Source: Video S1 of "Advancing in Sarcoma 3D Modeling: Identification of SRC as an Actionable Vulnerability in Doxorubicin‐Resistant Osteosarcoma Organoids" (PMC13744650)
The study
The authors take surgically removed human sarcomas and sarcoma xenografts grown in mice, break the tissue down mechanically and with enzymes, embed the cells in drops of basement membrane extract (Cultrex BME), and test whether organoids can be grown from them and used to study drug response.

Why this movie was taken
It belongs to the part on samples taken directly from patients. It shows live culture of one leiomyosarcoma sample, LMS01, in the gel under serum-free growth medium. No drug treatment is described for this recording. The view is a single panel that looks like unstained transmitted light; no fluorescent marker is described, so colours and brightness do not report any molecule. The paper describes a 10 s video; the file has 290 frames. There is no printed clock or scale bar in the frames shown, and the pixel size and exact day of culture are not given.

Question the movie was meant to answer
How do the structures in this living culture look and behave over several seconds, and do they differ from one another?

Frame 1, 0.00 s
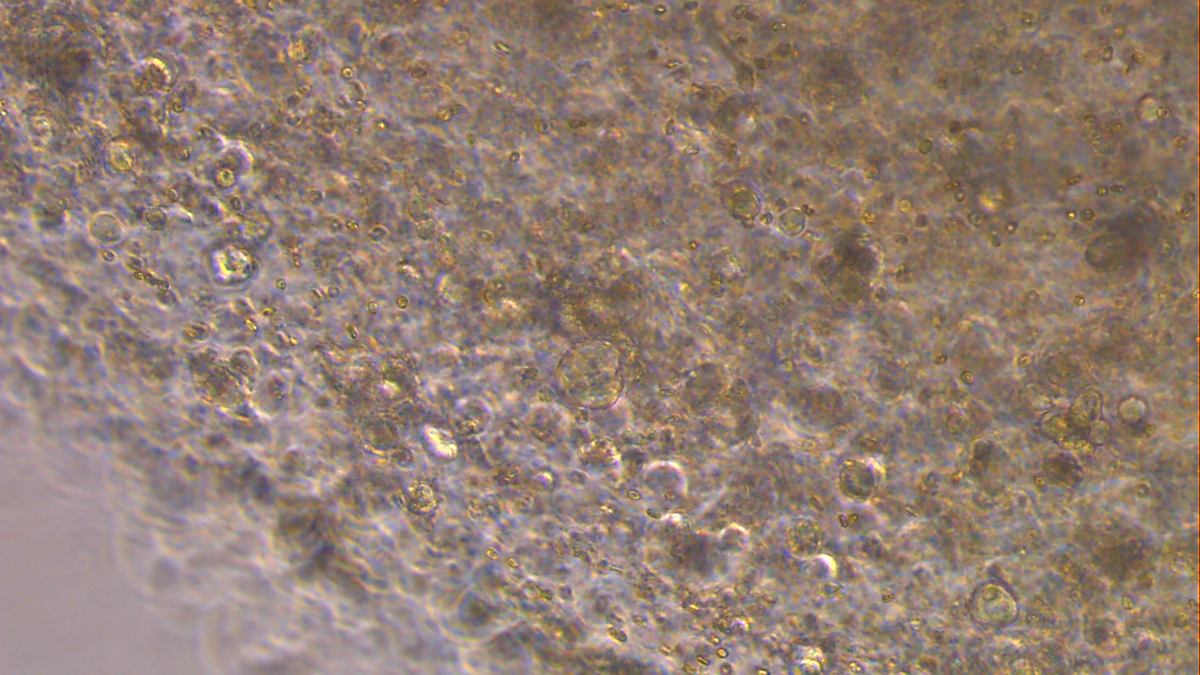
Leiomyosarcoma cells, malignant cells with smooth-muscle features, are living here in a three-dimensional gel after the patient's tumour was broken apart. Basement membrane extract is typically rich in laminin and collagen IV; it holds cells in place, offers integrin attachment sites and lets nutrients diffuse in. Sarcoma cells are mesenchymal, so nothing obliges them to build the polarised, hollow epithelium of a carcinoma organoid; surviving cells may stay single, clump or form rounded bodies. Fresh digests usually also carry stromal and immune cells, red cells and debris, and morphology alone cannot sort these.

The culture is crowded and mixed, filling the gel up to its border with cell-free medium. The most distinct structure is a large sphere with a thin, smooth boundary and granular, fairly translucent contents, pressed against smaller bodies. It could be a compact multicellular organoid, a fluid-filled cyst or one swollen cell; a single optical plane cannot decide. Dark, dense clumps elsewhere are probably thicker aggregates or tissue fragments, some out of focus, and the many tiny refractile ovals are probably red cells or debris.

The recording asks which structures move over seconds, a timescale suited to contraction, intracellular motion or drift, but too short for growth or division. One frame shows form, not viability.

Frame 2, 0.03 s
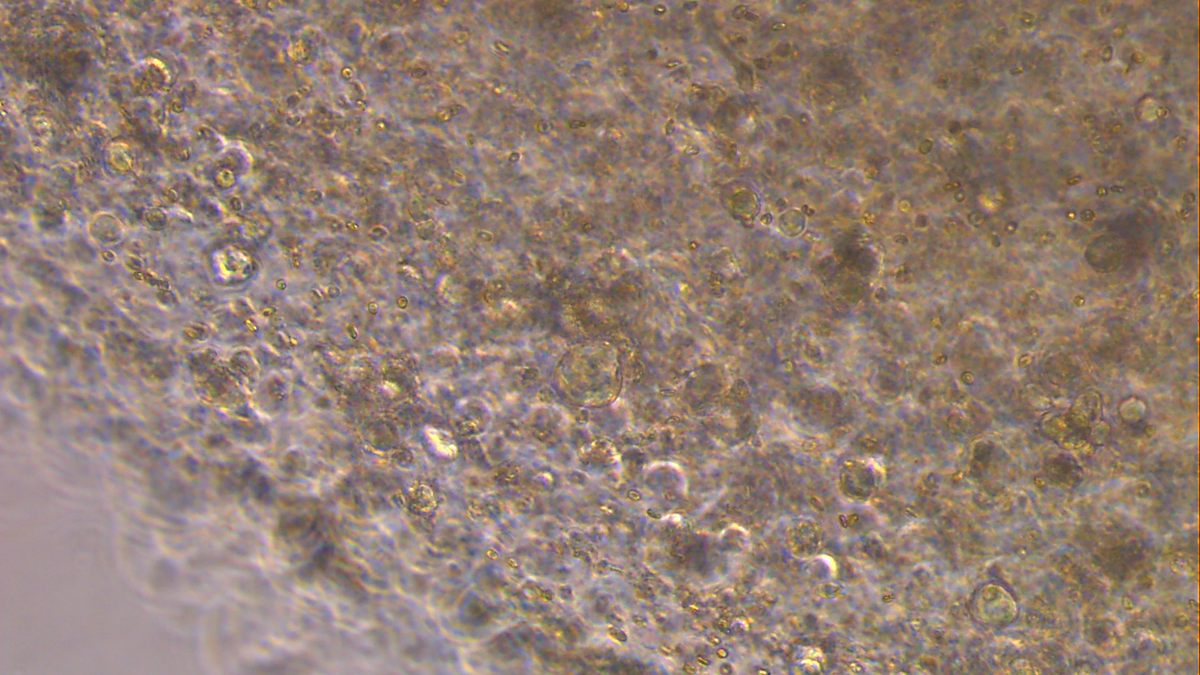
The large sphere seems to move independently of the surrounding culture: its lower and right edges sit slightly further inward and its granular contents form a different pattern, while the small bodies touching it and the neighbouring aggregates hold their places. A shift of the gel or stage would have carried them all together, so the motion probably belongs to the sphere itself, which may be loosely held in a pocket of matrix.

If playback is real time, a displacement of a few percent of its diameter in one frame is too fast for crawling or growth, and probably for smooth-muscle-like contraction, which usually takes seconds. Turning or rocking in place, or stirring of the contents, would fit better. Beating cilia can drive such motion in other organoids, which would raise the possibility of non-tumour epithelial cells, but no cilia are resolved here. One step cannot establish rotation or exclude image noise; a consistent direction would be needed.

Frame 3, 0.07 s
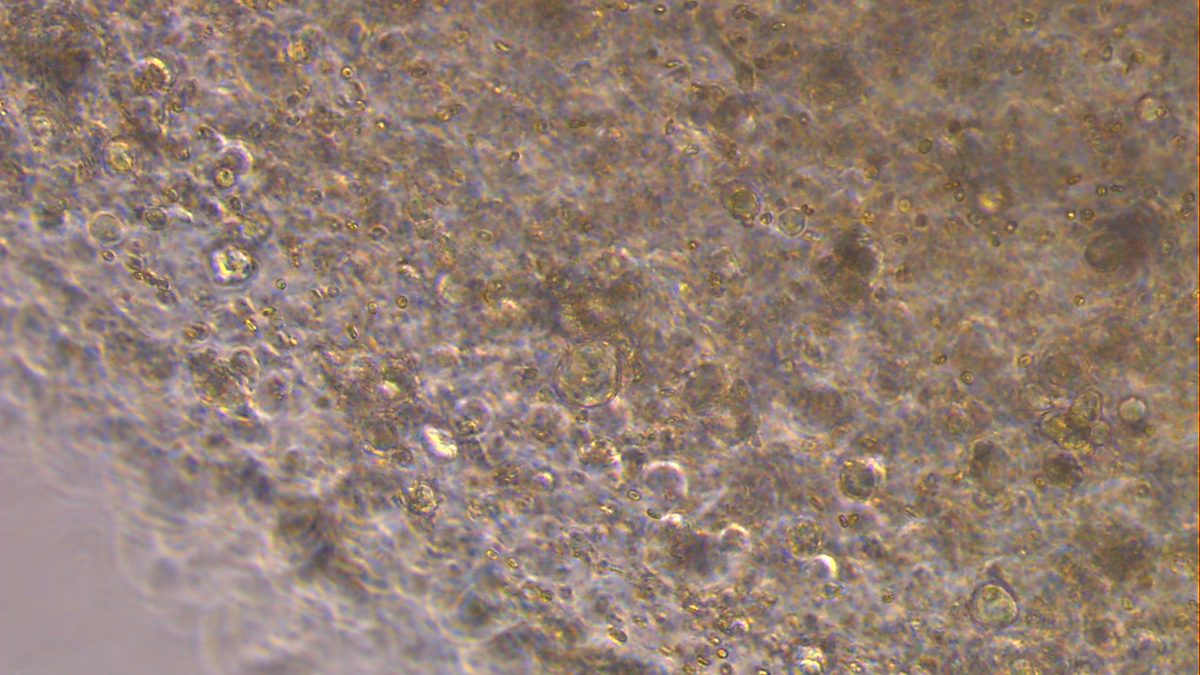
The large sphere keeps changing while its surroundings stay still, which strengthens the case that the motion is its own. Its right wall is now straighter and shows a double contour, and the granules inside form a new pattern. The small bodies touching it and the dark aggregate above have not moved. Its overall width is almost unchanged, so the inward shift of the last step has not continued as shrinkage, and this argues against a sustained contraction.

A slightly irregular body turning or rocking within a snug pocket of matrix could produce this, because each new orientation would bring a different profile into focus. The doubled edge might then be the body's surface lying beside the pocket wall, or two layers of its own wall. Stirred contents pressing on a flexible wall remain possible. No granule can be followed confidently between the two frames, so neither a direction of rotation nor a driving force, such as cilia, can be established.

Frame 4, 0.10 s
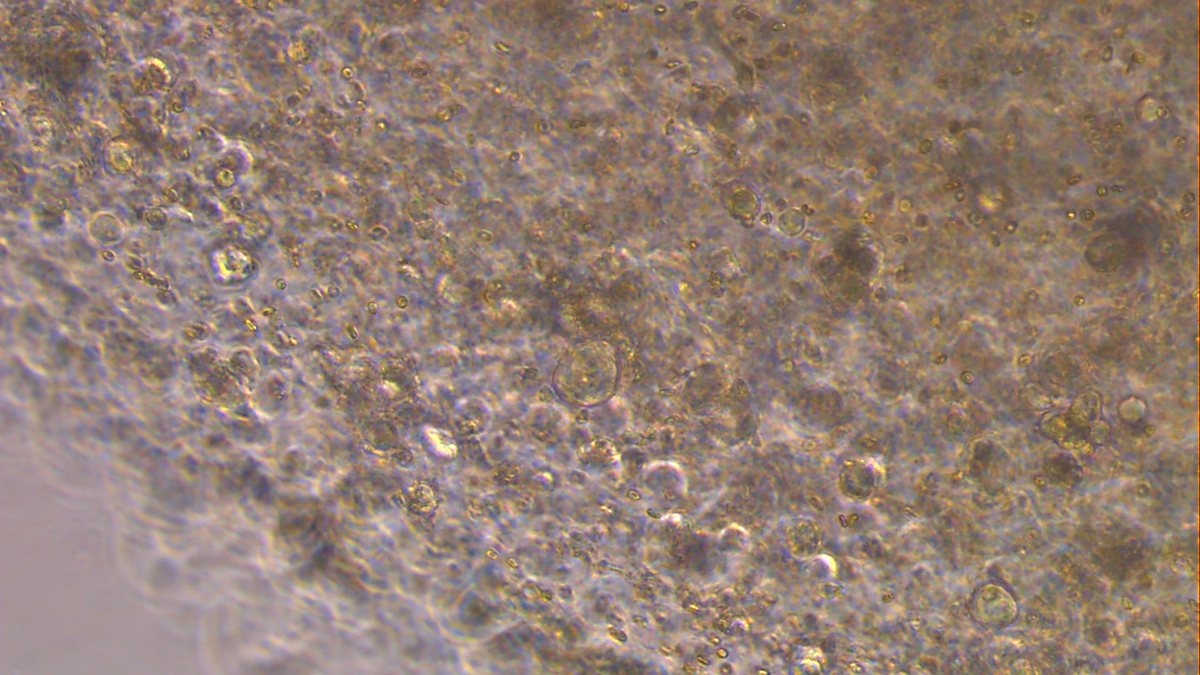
The large sphere has moved sideways as a whole and regained a rounder outline, while the small bodies touching it and the other aggregates stay in place. Its left edge has advanced slightly as its right edge withdrew, with little change in area. That pairing fits a body rocking, or turning off-centre, better than contraction, which should draw opposite edges together.

The straight, doubled right wall has become a single curved contour. A fixed pocket wall should have stayed visible once the sphere pulled away, so my suggestion that the outer line was the matrix now looks less likely; it was more probably part of the body's own uneven or layered surface, carried round or out of focus. Most of the granules again form a new pattern, but one bright spot near the centre is exactly where it was in the previous frame, although the outline around it has moved. It may lie near the axis of a turning body, or be something stationary seen through a translucent one. Rotation therefore remains probable rather than shown, and what powers it, cilia or otherwise, is still unknown.

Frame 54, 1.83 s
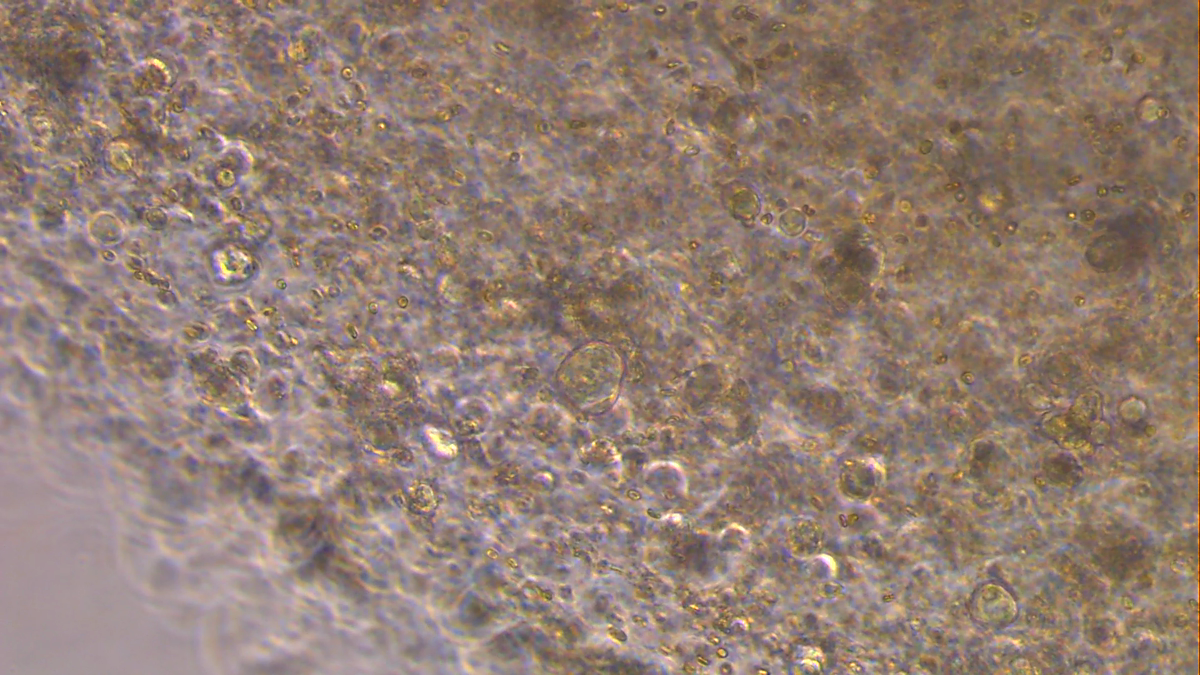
The large sphere is turning steadily in place, probably about once a second, while the cells and aggregates around it keep their positions. Its outline carries a blunt corner that stands out on the side away from the neighbouring granular patch at 0.42 s, passes the small dark body beneath, and forms a bulge beside the patch at 0.90 s. The same sequence has since restarted, with the corner out again at 1.42 s. The profile does not run backward between these events, as it would in simple rocking, and its area varies by only a few percent, which argues against pulsing contraction.

The body reveals two parts: a granular mass and, on the lower right, a clearer crescent between that mass and the outer contour. The crescent opens over the last tenth of a second and was there one turn earlier, at about 0.87 s, so it is a fixed feature brought repeatedly into view. It may be a thin lobe, a fluid-filled gap or a fold in the wall, as my layered-surface reading suggested. Contents stirred inside a flexible wall would be unlikely to rebuild the same picture.

A steady turn needs a continuing drive rather than recoil from a knock. Outward-beating cilia could supply it, but none is visible and the sphere's tumour identity is unproven.

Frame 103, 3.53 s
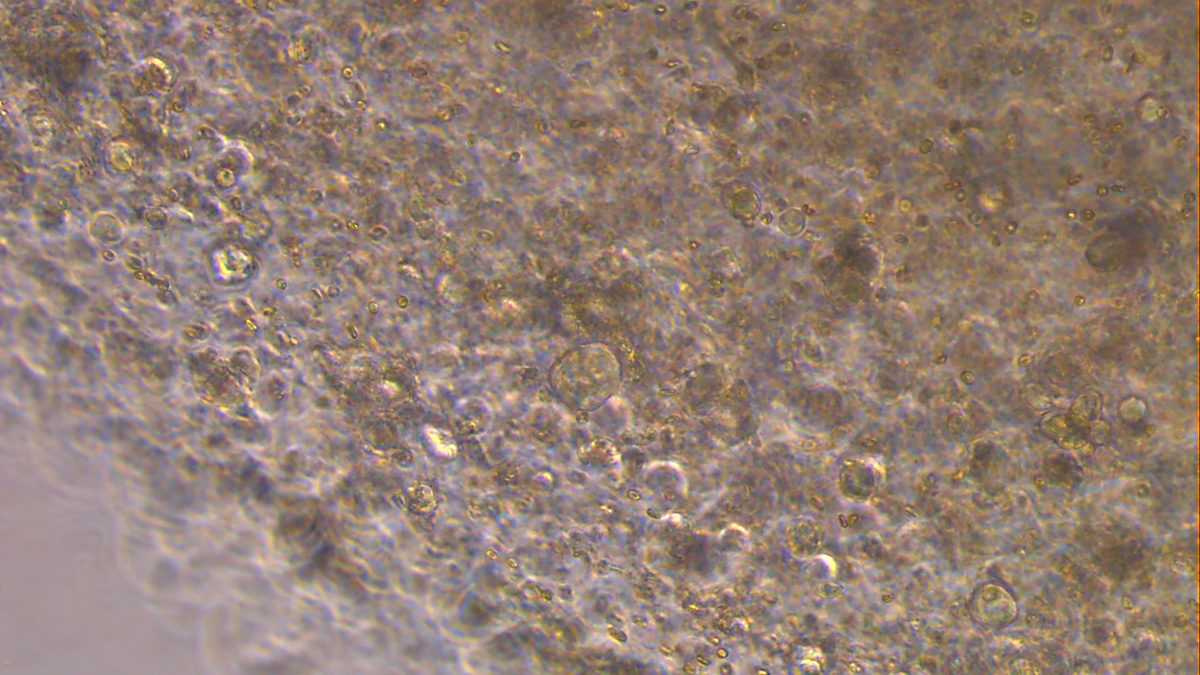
The large sphere has made almost two more turns at the same pace, so whatever drives it has neither run down nor carried it away through the matrix. The bulge beside the granular patch came round at 1.87 and 2.84 s, and the blunt corner on the opposite side stood out at 2.39 and 3.36 s, each pair about a second apart. Neighbouring bodies keep their places, although their stillness does not mean they are dead.

The body is now a little past the moment when the corner points away from the patch. That is why its profile is wide and the clear crescent almost out of view, and why its outline has softened from angular to round over the last tenth of a second as the corner swings on. The crescent was present again at about 2.8 s, in the same place and with much the same granules around it as at 1.83 s. Such faithful repetition suggests that wall and contents turn together as one fairly rigid, uneven body, with no sign of swelling or collapse.

The inner texture does not simply wheel round in the plane of view, so the axis is probably tilted and structures pass into and out of focus. Ciliary drive remains possible, but no cilia are resolved and the cell type is unproven.

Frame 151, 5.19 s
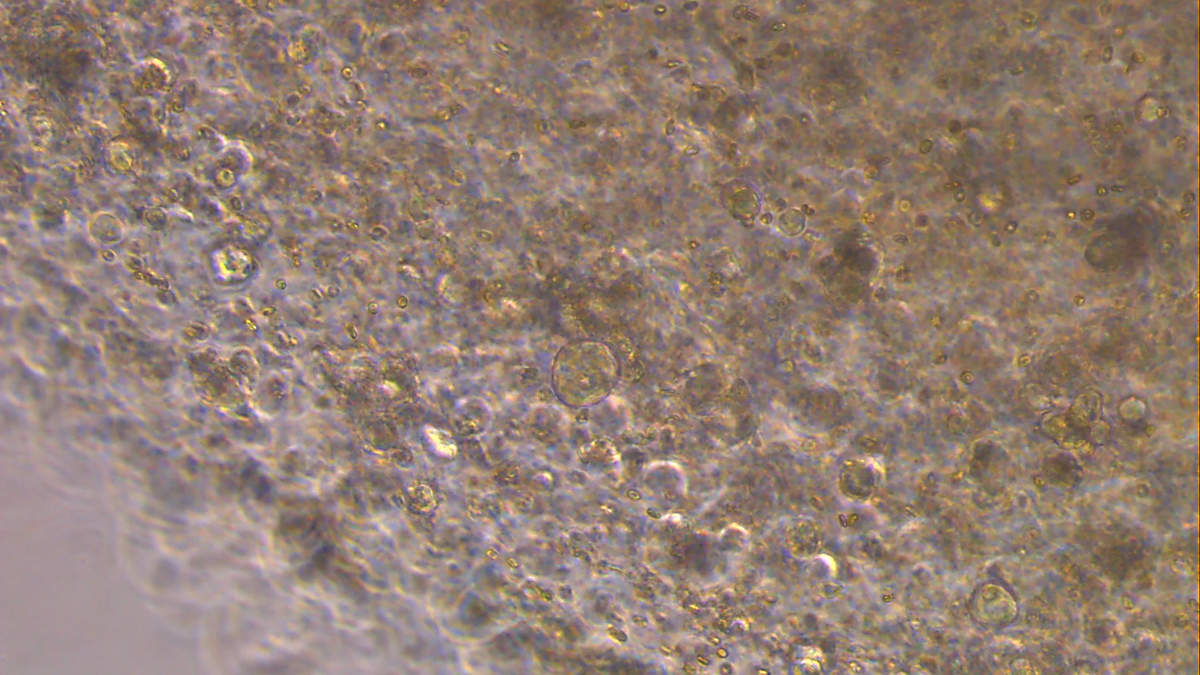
The large sphere is still turning in place after more than five full turns, with no sign of slowing, swelling, collapse or escape from its site. The bulge beside the granular patch returned at 3.84 and 4.81 s and the blunt corner at 4.33 s, so the interval of about one second is unchanged. The body now lies between these two phases: its lower edge has drawn back from the small dark body, and its outline is round and shifting toward the side where the corner will next stand out.

The small change of tilt over the last tenth of a second is therefore only a fraction of one turn, not a beat of its own. One turn per second is also not a ciliary beat frequency. In spheroids grown from healthy human nasal lining, outward-facing cilia beat at about 9 Hz and can spin the whole spheroid around its axis (PMC5364668), so many fast strokes could sum to slow rotation here too. That remains a guess, because no cilia are resolved and the sphere's cell identity is unproven. Neighbouring bodies keep their positions.

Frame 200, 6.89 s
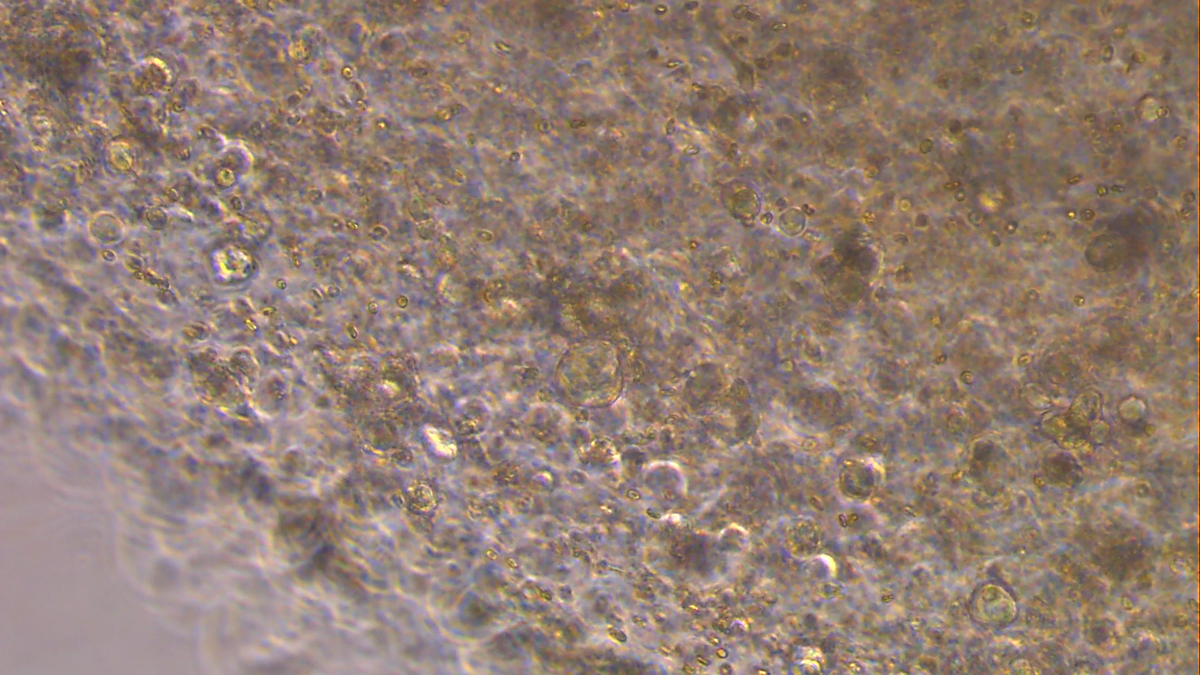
The large sphere has now completed about seven turns and presents almost the same face as at the start of the recording: the outline, faint boundary, broad rim and granule pattern at 6.89 s closely match those at 0.00 s. The bulge beside the granular patch came at 5.78 and 6.78 s and the blunt corner at 5.33 and 6.26 s. A body that returns to the same picture after seven cycles has kept both its internal arrangement and its axis nearly fixed, which loosely stirred contents could not do.

A clear rim separates the granular contents from a thin outer contour on the left and lower left, whereas at 1.83 s the gap lay at the lower right. These are different phases of the turn, so the views are best explained by an uneven, layered surface carried round. The boundary is fainter and less sharp than at 5.19 s while neighbouring bodies stay equally focused, as expected when a tilted axis carries part of the surface out of the focal plane; the wall has not been lost.

The area shows no net growth or shrinkage. Cilia remain a plausible motor, but none is resolved, and the surrounding culture still shows no comparable motion.

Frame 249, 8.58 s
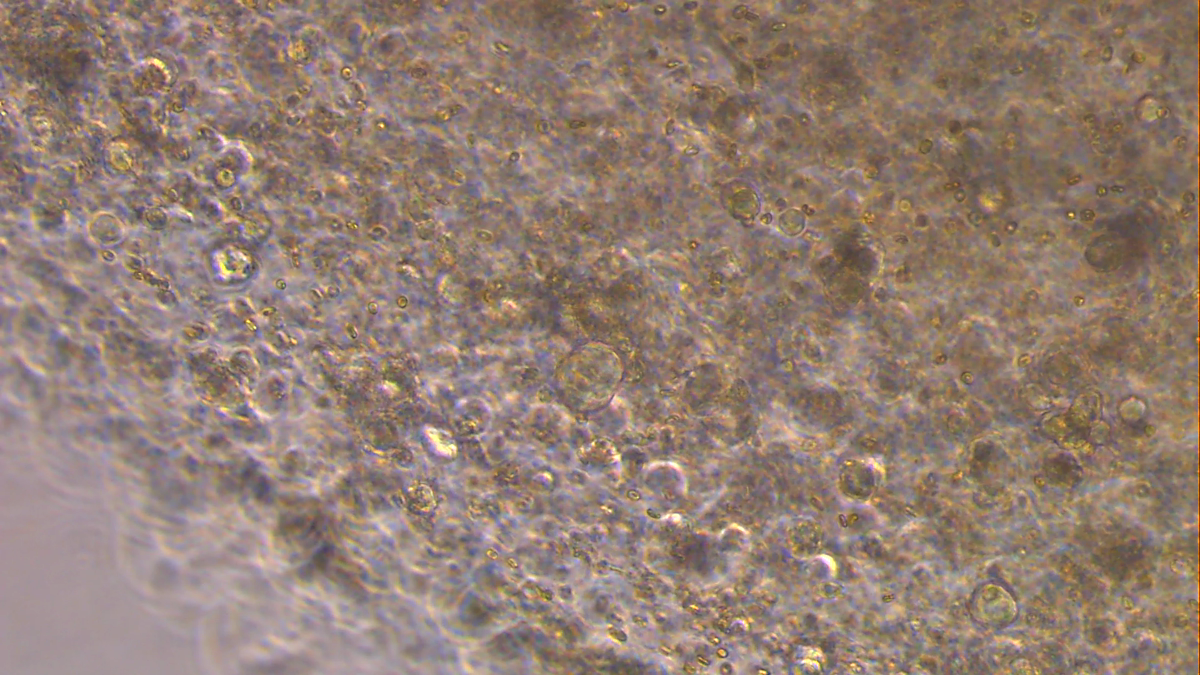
The large sphere keeps turning at about one turn per second and is on its way to its next bulge. Its profile is now a slightly slanted oval and its lower edge reaches over the small dark body beneath it. The same reach accompanied the earlier passages that led to a bulge, the latest of them at 7.75 s, and it comes about a third of a second after the blunt corner stood out on the opposite side at 8.24 s. The position is thus a passing phase, although it fills the last tenth of a second, and the area is no larger, which argues against swelling.

The clear rim seen on the left at 6.89 s has turned out of view, and a paler crescent is appearing at the lower edge, where it has appeared at this stage of earlier turns. The sharper, partly doubled margin now lies on the upper right. Together these fit one uneven body whose features come into focus in a fixed order.

The steady pace implies a drive that keeps balancing the drag of the surrounding fluid or gel. Outward-beating cilia would fit, but none is seen. Neighbouring bodies stay put, so this vigorous motion remains particular to one structure, whose cell type is unproven.

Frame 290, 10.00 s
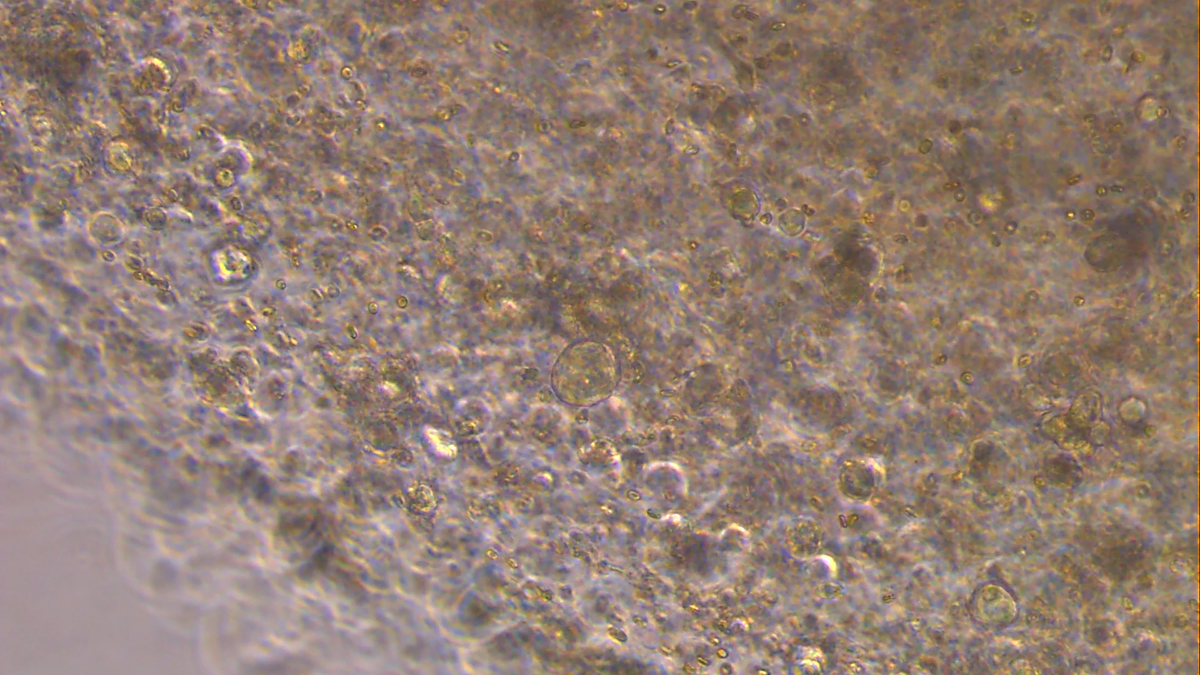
The large sphere is still turning when the recording ends, having brought the bulge beside the granular patch round ten times in ten seconds. The last two came at 8.72 and 9.69 s, with the blunt corner on the opposite side at 9.24 s, so the pace has not slowed. The body has since moved on from the last bulge: its lower edge has withdrawn from the small dark body and its opposite flank has moved outward, while its area has changed by only a few percent.

The wall is crisp around the left and lower sides and looks layered on the right, a view also seen at this stage of earlier turns. The final turn repeats the earlier ones a little less exactly, so the axis may be tilting slightly, but the culture has not displaced the sphere. No single granule can be followed all the way round, because each leaves the plane of focus. The evidence for rotation is that outline features travel one way and that the whole picture recurs in the same order.

Over ten seconds one structure turned persistently while its neighbours kept their positions. Ciliary drive remains plausible, perhaps in non-tumour epithelium, but motion alone proves neither cilia nor cell identity.

